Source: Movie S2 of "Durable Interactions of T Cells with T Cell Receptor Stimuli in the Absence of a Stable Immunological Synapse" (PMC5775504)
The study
The authors put freshly isolated T cells on glass carrying T cell receptor stimuli, either continuous or limited to small spots, and measure how the cells move and how long they stay engaged.

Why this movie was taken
It compares human naive (left) and memory (right) CD8 T cells on 10 µm printed spots of anti-CD3 antibody (magenta, fluorescently labelled), 30 µm apart on a square grid. The whole surface is also coated with the chemokine CCL21 and the adhesion ligand ICAM1. Grey is transmitted light (DIC). Bottom: full images. Top: same data, masked to the dilated spots and cell contact footprints, so that only engaged cells are tracked. Small yellow squares are tracked positions; a larger yellow square flashes where a track ends, scored as exit from the spot. Cells attaching later may be untracked. There was some fluid drift in the naive channel. Printed clock 00:00:00 to 00:57:00, about 30 s per frame (from clock and frame count). Scale bar 10 µm.

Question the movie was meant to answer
How do naive and memory cells behave on and around the spots, and how long does each stay on its spot?

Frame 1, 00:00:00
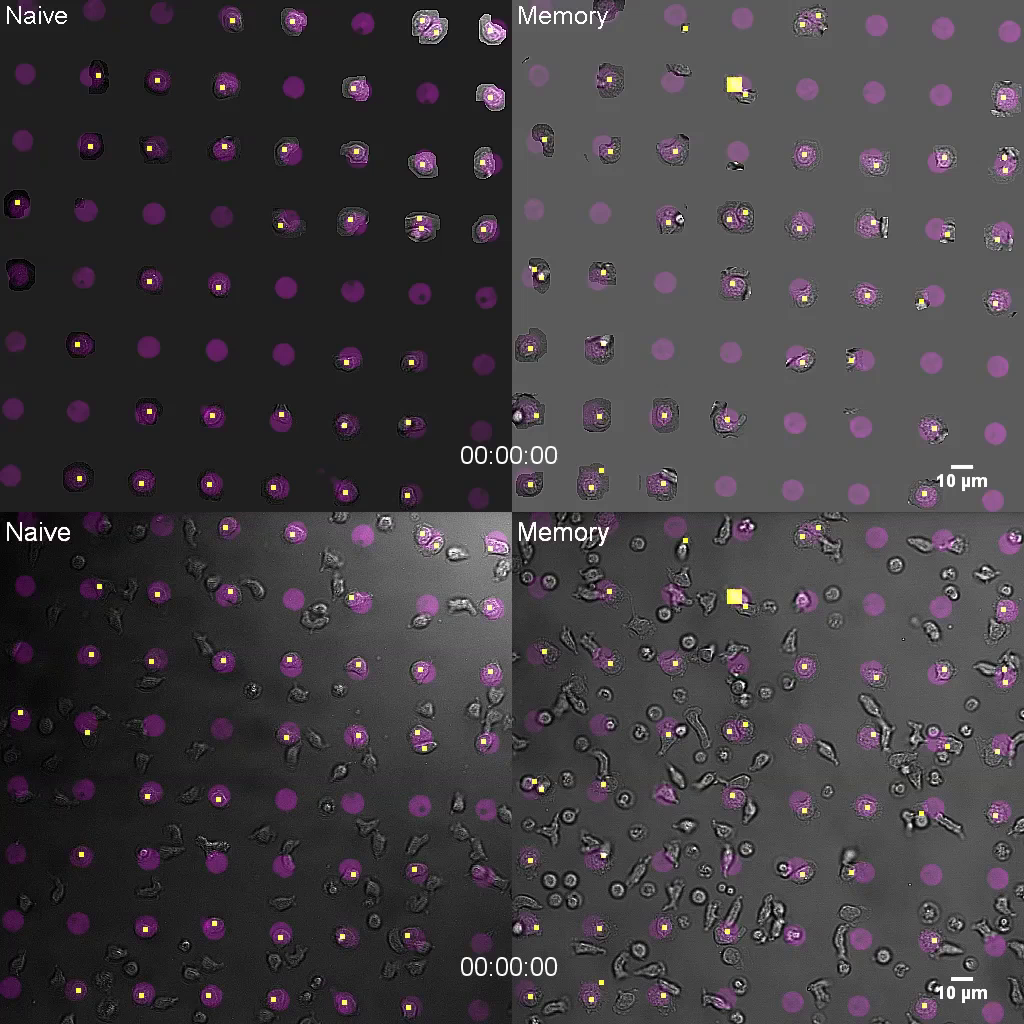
Each CD8 T cell here is choosing between crawling and stopping. CCL21, sensed through CCR7, polarizes the cell and drives actin-based crawling, while the integrin LFA-1 grips ICAM1 for traction. Both cues cover the whole surface, but anti-CD3 is confined to the spots, so only there is the T cell receptor complex crosslinked. In other work, receptor signalling imposes a stop: the cell spreads into a symmetric synapse. If symmetry breaks, it becomes a motile kinapse, which keeps signalling while it moves. A 10 µm spot is about one cell footprint, so a cell that moves soon loses its stimulus. The experiment asks whether naive and memory cells differ in how long they hold on.

Recording begins after attachment, with many spots in both populations already occupied. Most engaged naive cells are rounded and spread over their spot, as expected for arrest, whereas cells between spots are elongated, consistent with CCL21-driven polarity. Memory cells also spread on spots, but several sit at the edge or extend beyond it, and one track is already marked as ended. Off the spots, memory cells are either elongated or round and bright-rimmed; the round ones are probably poorly attached or weakly responsive to CCL21. One frame cannot show movement or dwell time.

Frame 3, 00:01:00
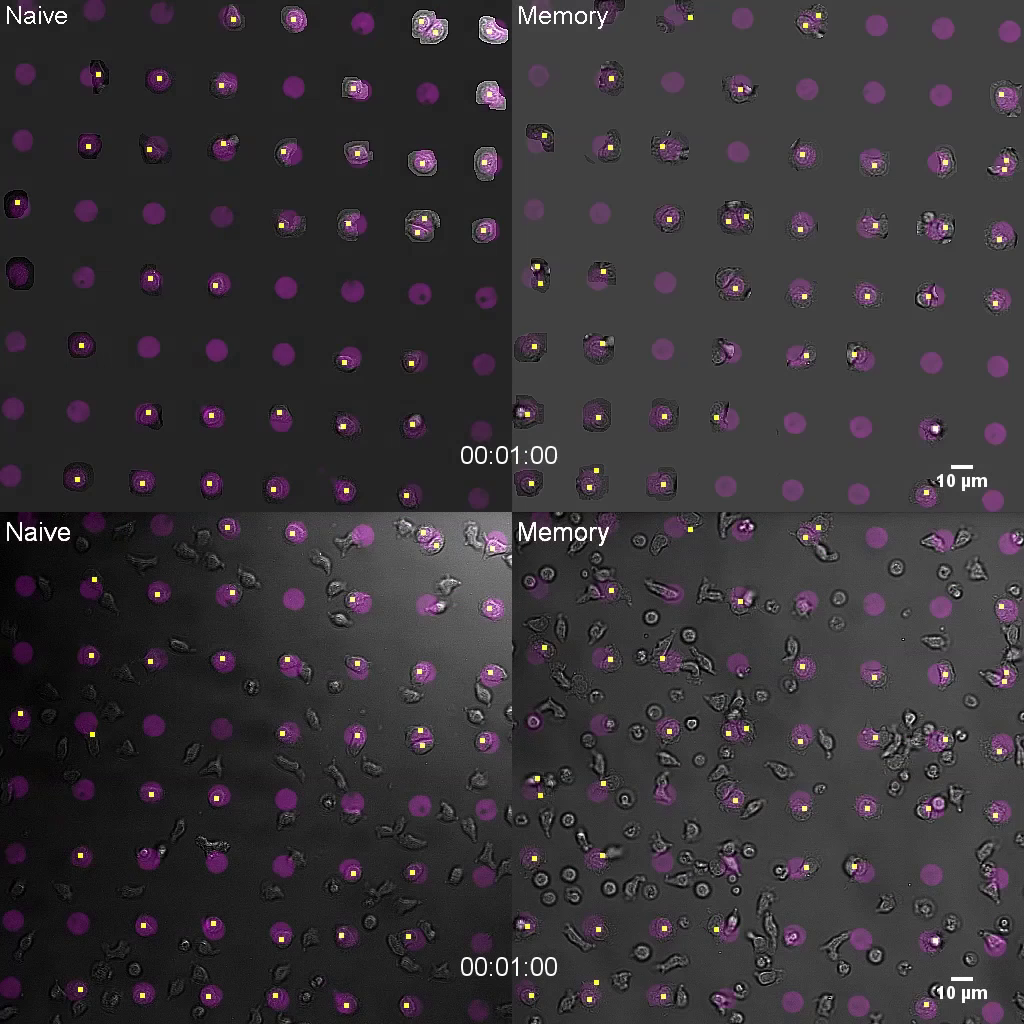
TCR engagement is already separating retention from motility. Naive cells on anti-CD3 keep their rounded footprints and shift by only a small part of a cell diameter. Unengaged neighbours, elongated and changing shape, have moved to new positions. Drift may add to that movement, but it affects engaged cells too, so local TCR signalling and adhesion are probably what hold them.

Memory cells also stay, but several reposition on their stimulus. One swings to the opposite edge of its spot within a minute, and another shifts from the middle of its spot to the rim, leaving part of the antibody uncovered. This fits a kinapse-like contact, in which polarized actin protrusion continues despite receptor engagement. Movement also goes inward: the cell beside the ended track now covers that spot, and others advance from the rim. A compact, bright body now sits over the edge of one broad memory contact. The contact still covers its spot, and the elongated cell that lay beside it at 00:00 is gone from there, so the body is probably that second cell, clinging at one end and tipped up off the surface. No new exit is flagged in either population, so dwell times cannot yet be compared.

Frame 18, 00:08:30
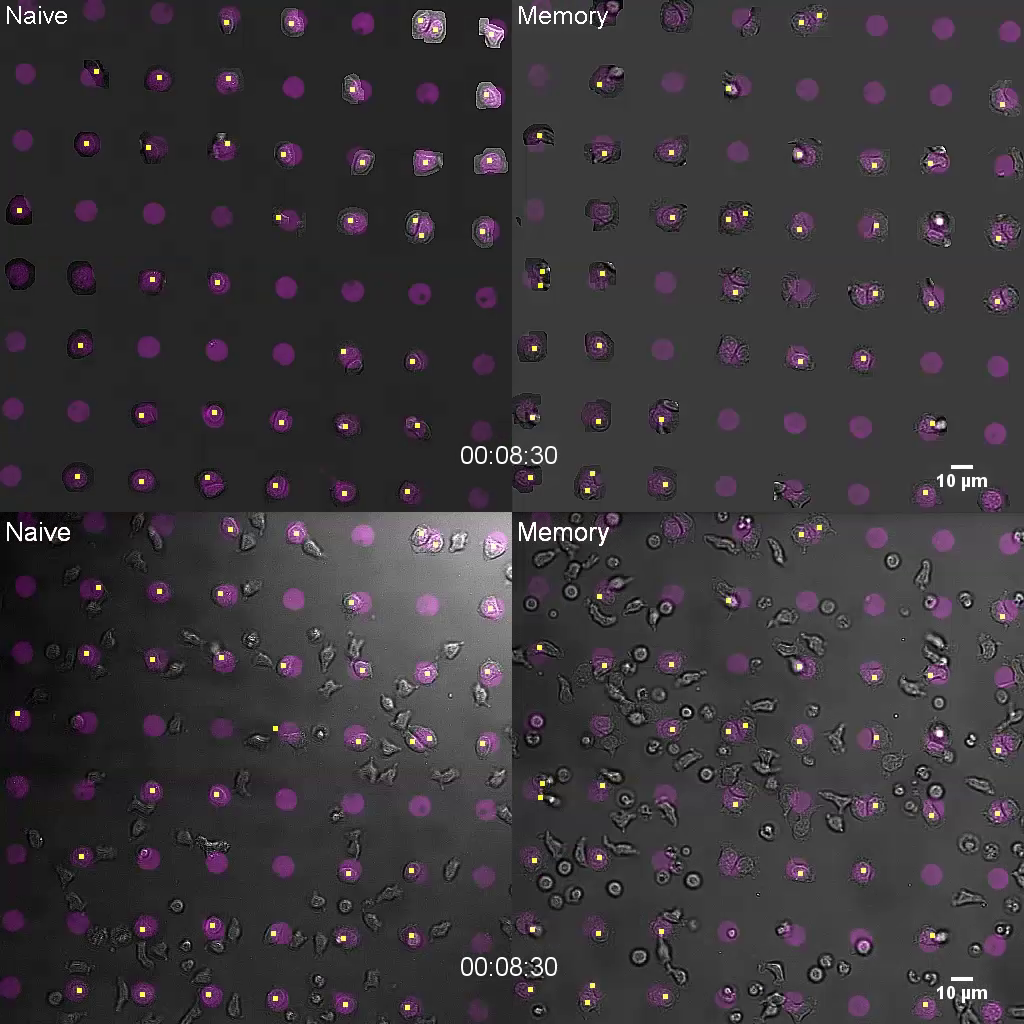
Memory cells are now losing their TCR stimulus, while naive cells largely keep theirs. Five memory exits are flagged: one cell leaves at 2:00 from a rim where it already sat at 1:00, two cells sharing a spot leave at 2:00 and 3:30, and two more tracks end at 8:00. Of these last two, one cell slides off its rim and leaves the spot almost bare; the other, also at the rim, leaves antibody that a spread cell still covers. This fits the kinapse idea: protrusion displaces the contact off a spot only one footprint wide, and probably the signal restraining CCL21-driven crawling then fades. Sharing may also have crowded some cells.

Other memory cells persist, including the one with a bright second body at its rim. That body swings between elongated and compact while the spread contact beside it stays, as expected of a loosely attached neighbour. Untracked memory cells have also spread on vacant spots, so capture continues alongside loss.

Most naive cells hold broad contacts as neighbours crawl past. Retention is not absolute: one now extends beyond its spot's edge, and the full view flags one exit at 2:30, from a cell that had just moved to its spot's rim; the masked view never shows that track. The early difference favours longer naive engagement, but few exits have occurred.

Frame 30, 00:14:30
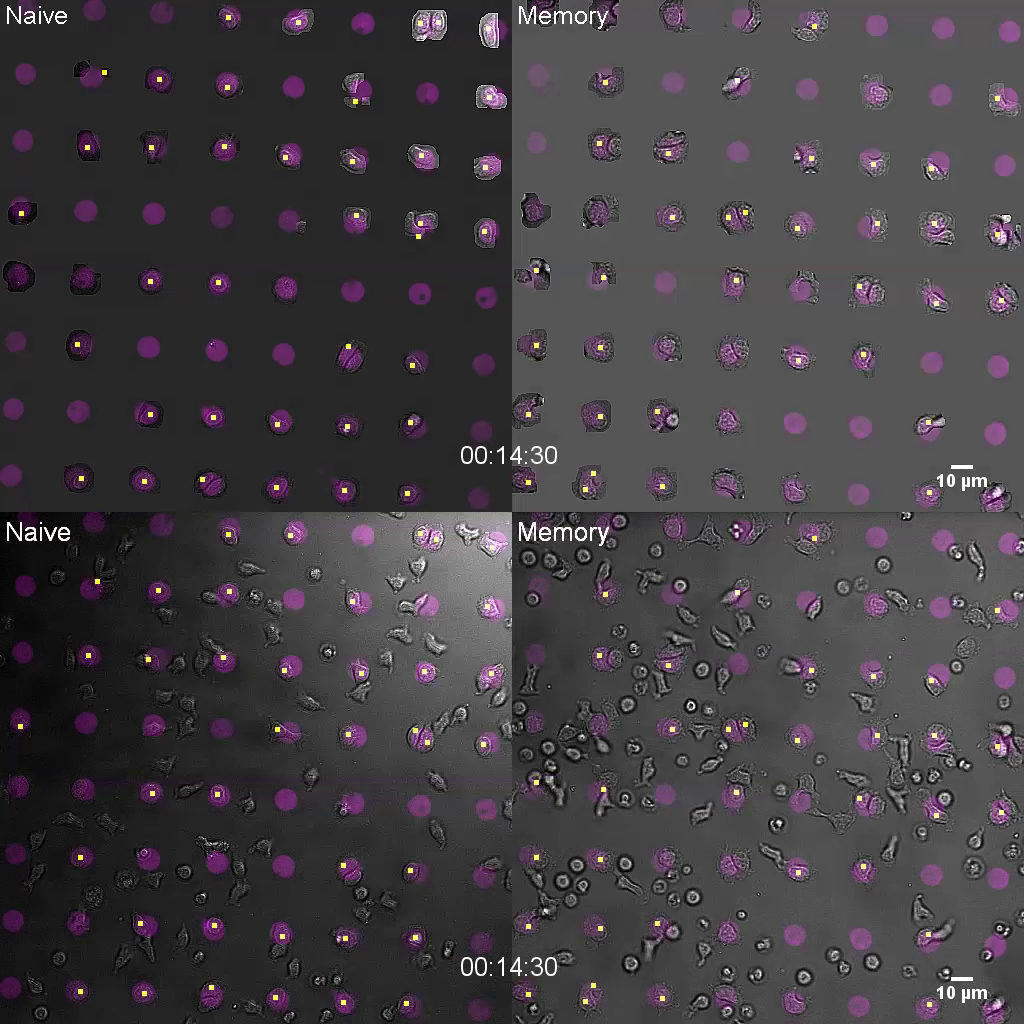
Memory cells keep losing tracks, and naive retention fails at one margin. The naive cell that had stretched past its spot is flagged as exiting around 13.5 minutes, after several minutes perched at the rim. Naive cells can therefore also drift into a kinapse-like state, though most still hold broad contacts. Three memory tracks end: a rim-attached cell leaves bare antibody at 12:00, and two others, at 12:30 and 14:00, each share a spot with a partner that stays.

Crowding alone does not explain exit, since two naive pairs and two memory pairs still share their spots. On another shared memory spot, the tracked position crosses from one cell to its neighbour while both keep their places, so that shift is probably a change of tracked cell rather than movement.

Capture is ongoing: memory cells have spread on several previously open spots. One such spot held a compact round cell earlier, so some round cells are probably responsive to TCR stimulus rather than inert. The bright body beside one memory contact is elongated again but still joined at the rim. The contact next to it now covers only part of its spot, having shifted toward one side, so second cell and engaged cell change independently.

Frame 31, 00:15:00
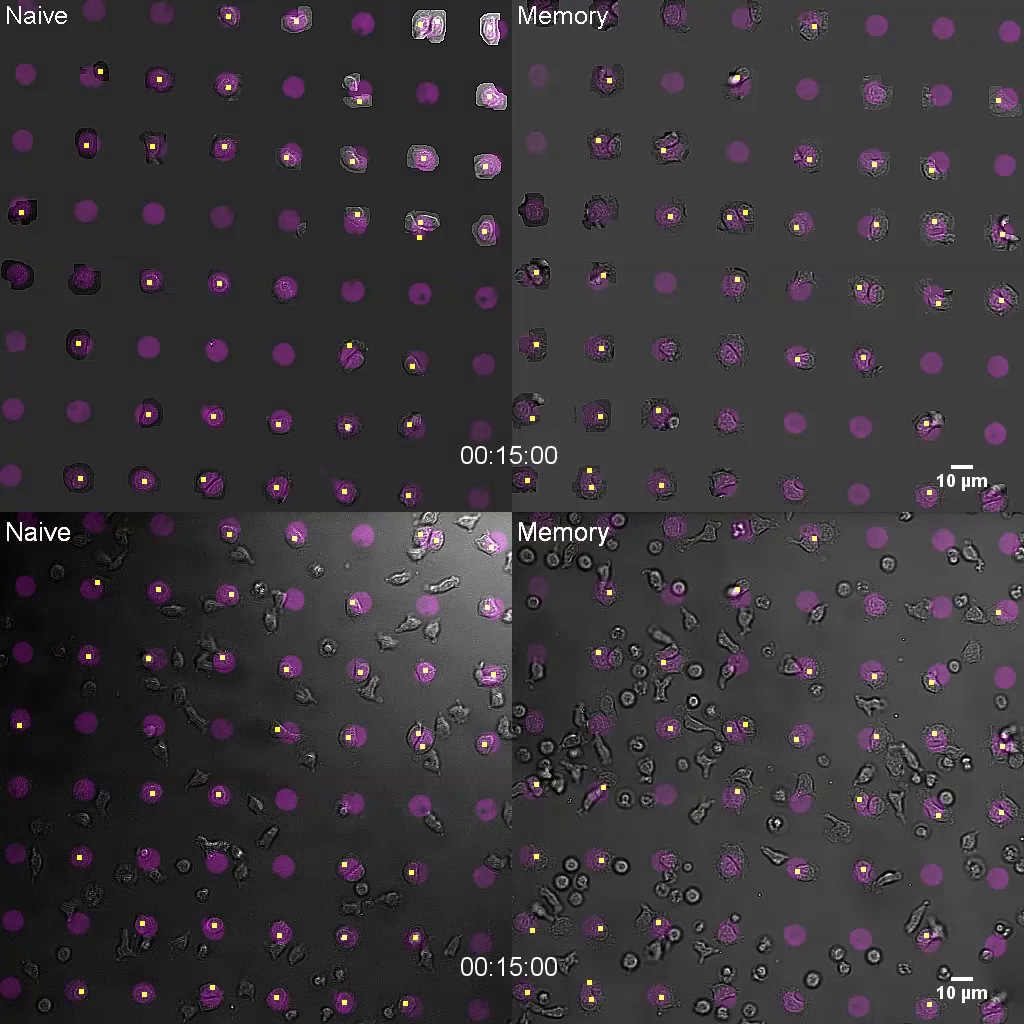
Neither population loses a tracked cell over this half minute, so receptor engagement is holding even contacts that only partly cover the anti-CD3. Several naive cells cling to a rim without being flagged as exits, and most broad naive contacts barely move. A peripheral contact can therefore persist and does not commit a cell to leaving.

Memory cells stay on but are more mobile. In one pair sharing a spot, one cell's tracked position moves from the edge toward the centre while its partner's moves out toward the margin. On another spot, the bright body at the rim changes from elongated to shorter while the spread contact beside it keeps its outline. That fits a second, loosely tethered cell changing tilt rather than renewed spreading of the engaged cell. Untracked cells also shift, one uncovering most of its spot.

The naive exit dated to 13.5 minutes needs caution: the full view still tracks a cell on that spot while the masked view does not, so the two naive views may be out of step.

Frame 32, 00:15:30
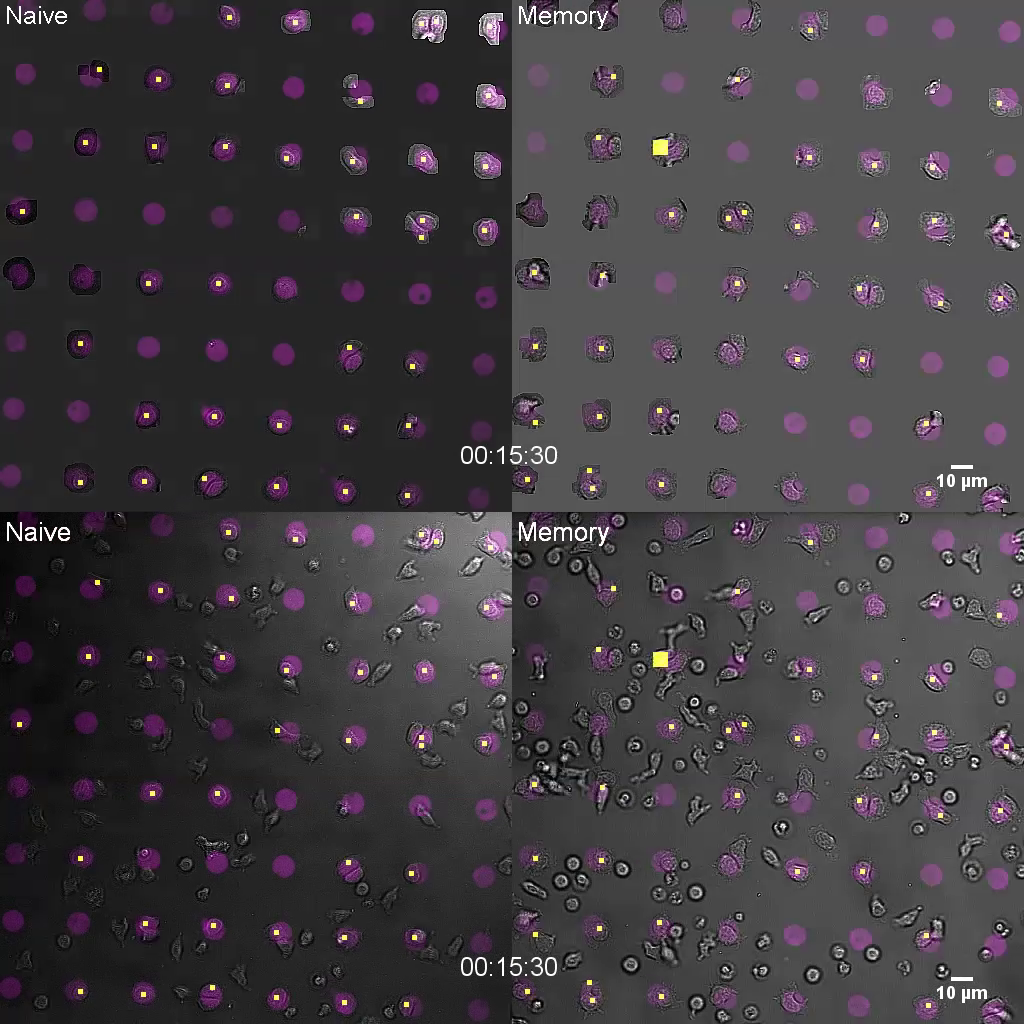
Memory cells keep breaking contact while naive cells hold. One memory track ends here, scored as exit: its cell was already on one side of its spot half a minute ago. Another cell body still covers much of the same anti-CD3, so the antibody there can still hold a cell. The departure therefore probably reflects that cell's own polarity, or competition for space, more than local loss of stimulus.

Displacement is not one-way. A memory cell that extended past its spot's rim has moved back over the antibody, so protrusion and adhesion can probably renew TCR contact from an off-centre position. On a neighbouring spot, a bright body that was compact is now elongated, but the cell spread beside it keeps its shape. That again looks like a second, loosely attached cell swinging on its anchor, not a retracted contact flattening.

Tracked naive cells barely shift, including the rim-attached ones, and none is flagged as leaving.

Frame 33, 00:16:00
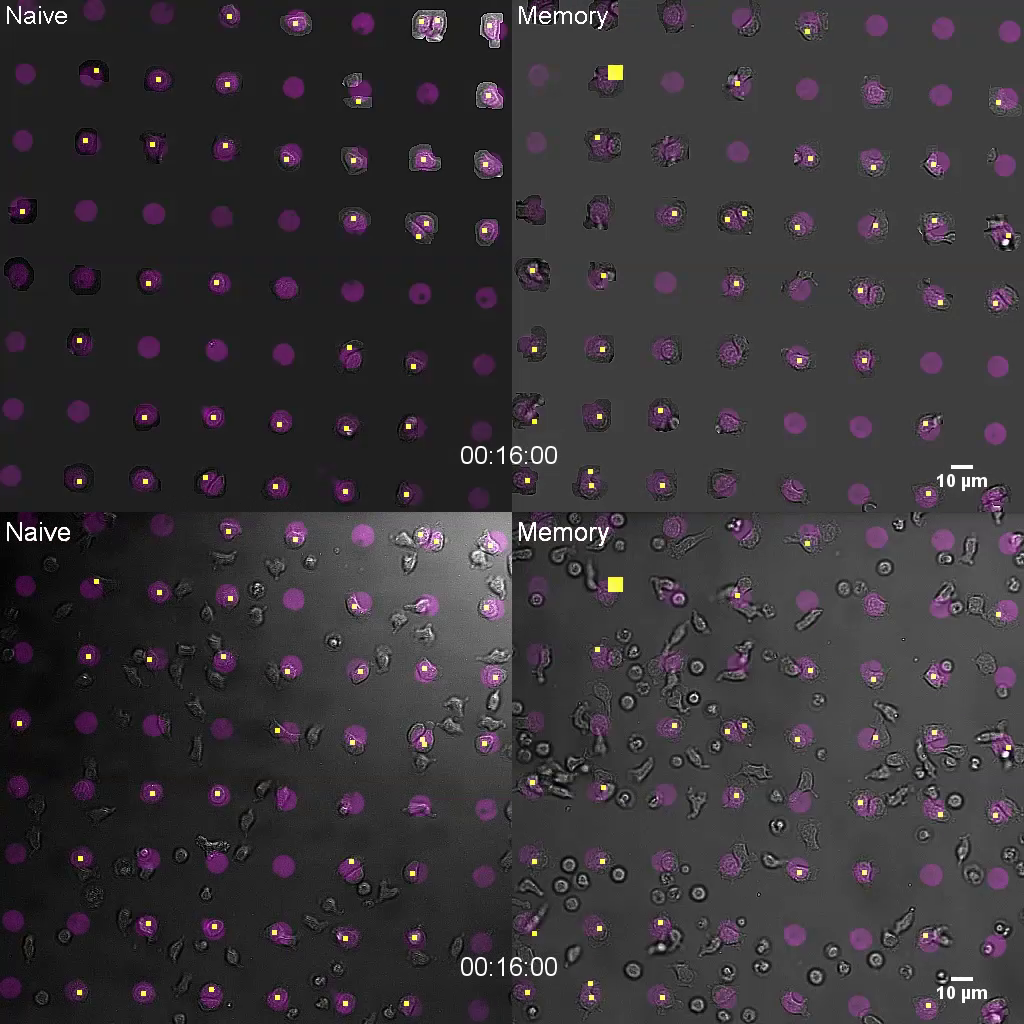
Another memory track ends here, on a spot next to the one that lost a cell half a minute ago, while naive cells hold. Its tracked position had moved to the spot's rim. However, a spread contact still covers this anti-CD3 much as it did before the flag, with an elongated cell attached to its edge, so no departure can be seen. The flag may mark a cell that slipped away beside its neighbour, or simply a lost track.

On the neighbouring spot, the remaining untracked memory cell now spreads more evenly over the anti-CD3. That supports the earlier view that the stimulus there can still arrest a cell, and that the departure reflected the leaving cell's own polarity or competition for space.

No naive exit is flagged, and one naive pair only shifts slightly on its shared spot. In the full view, elongated untracked naive cells overlap two previously open spots, but the masked view shows no newly occupied naive spot. Half a minute cannot separate capture from crawling across, and the cells have not rounded up over the antibody.

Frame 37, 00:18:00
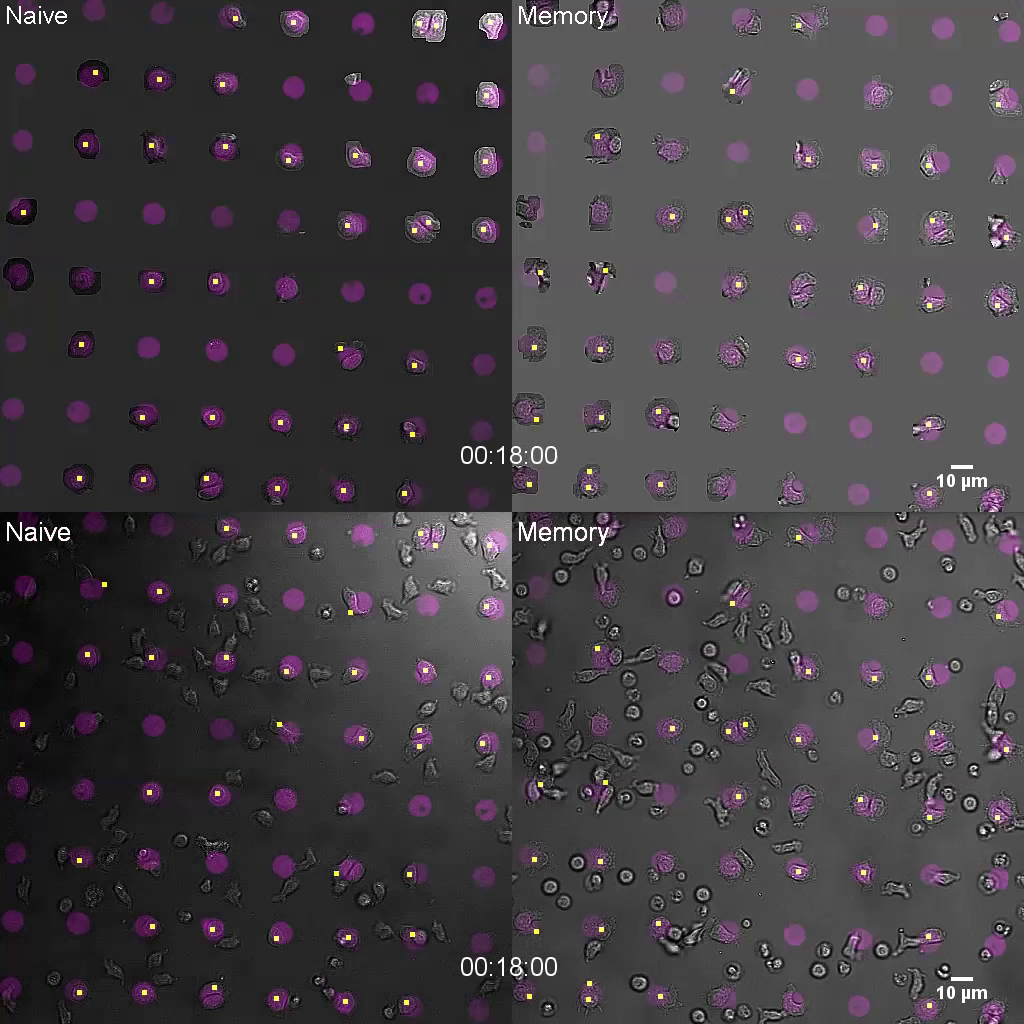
Naive arrest is loosening at the rim, while memory cells shift widely without losing a tracked contact. One naive cell already hanging off its spot is flagged as exiting at about 17 minutes, leaving the anti-CD3 largely open. The full view still tracks a cell there, repeating the earlier mismatch, so the naive exit time is uncertain. On a shared naive spot, one cell's tracked position moves past the rim while another cell covers the antibody, possibly through competition for contact area. Most other naive contacts hold.

Among memory cells, one that had covered most of its spot draws back within two minutes to a narrow contact at the lower rim, and another slides to one side, uncovering much of its anti-CD3. Both remain engaged, probably because residual TCR and LFA-1 contact still anchors them as actin protrusion shifts the body. An untracked memory cell moves onto an open spot, covers much of it, then shifts to its far edge within about 1.5 minutes, so TCR contact does not always impose a prompt stop.

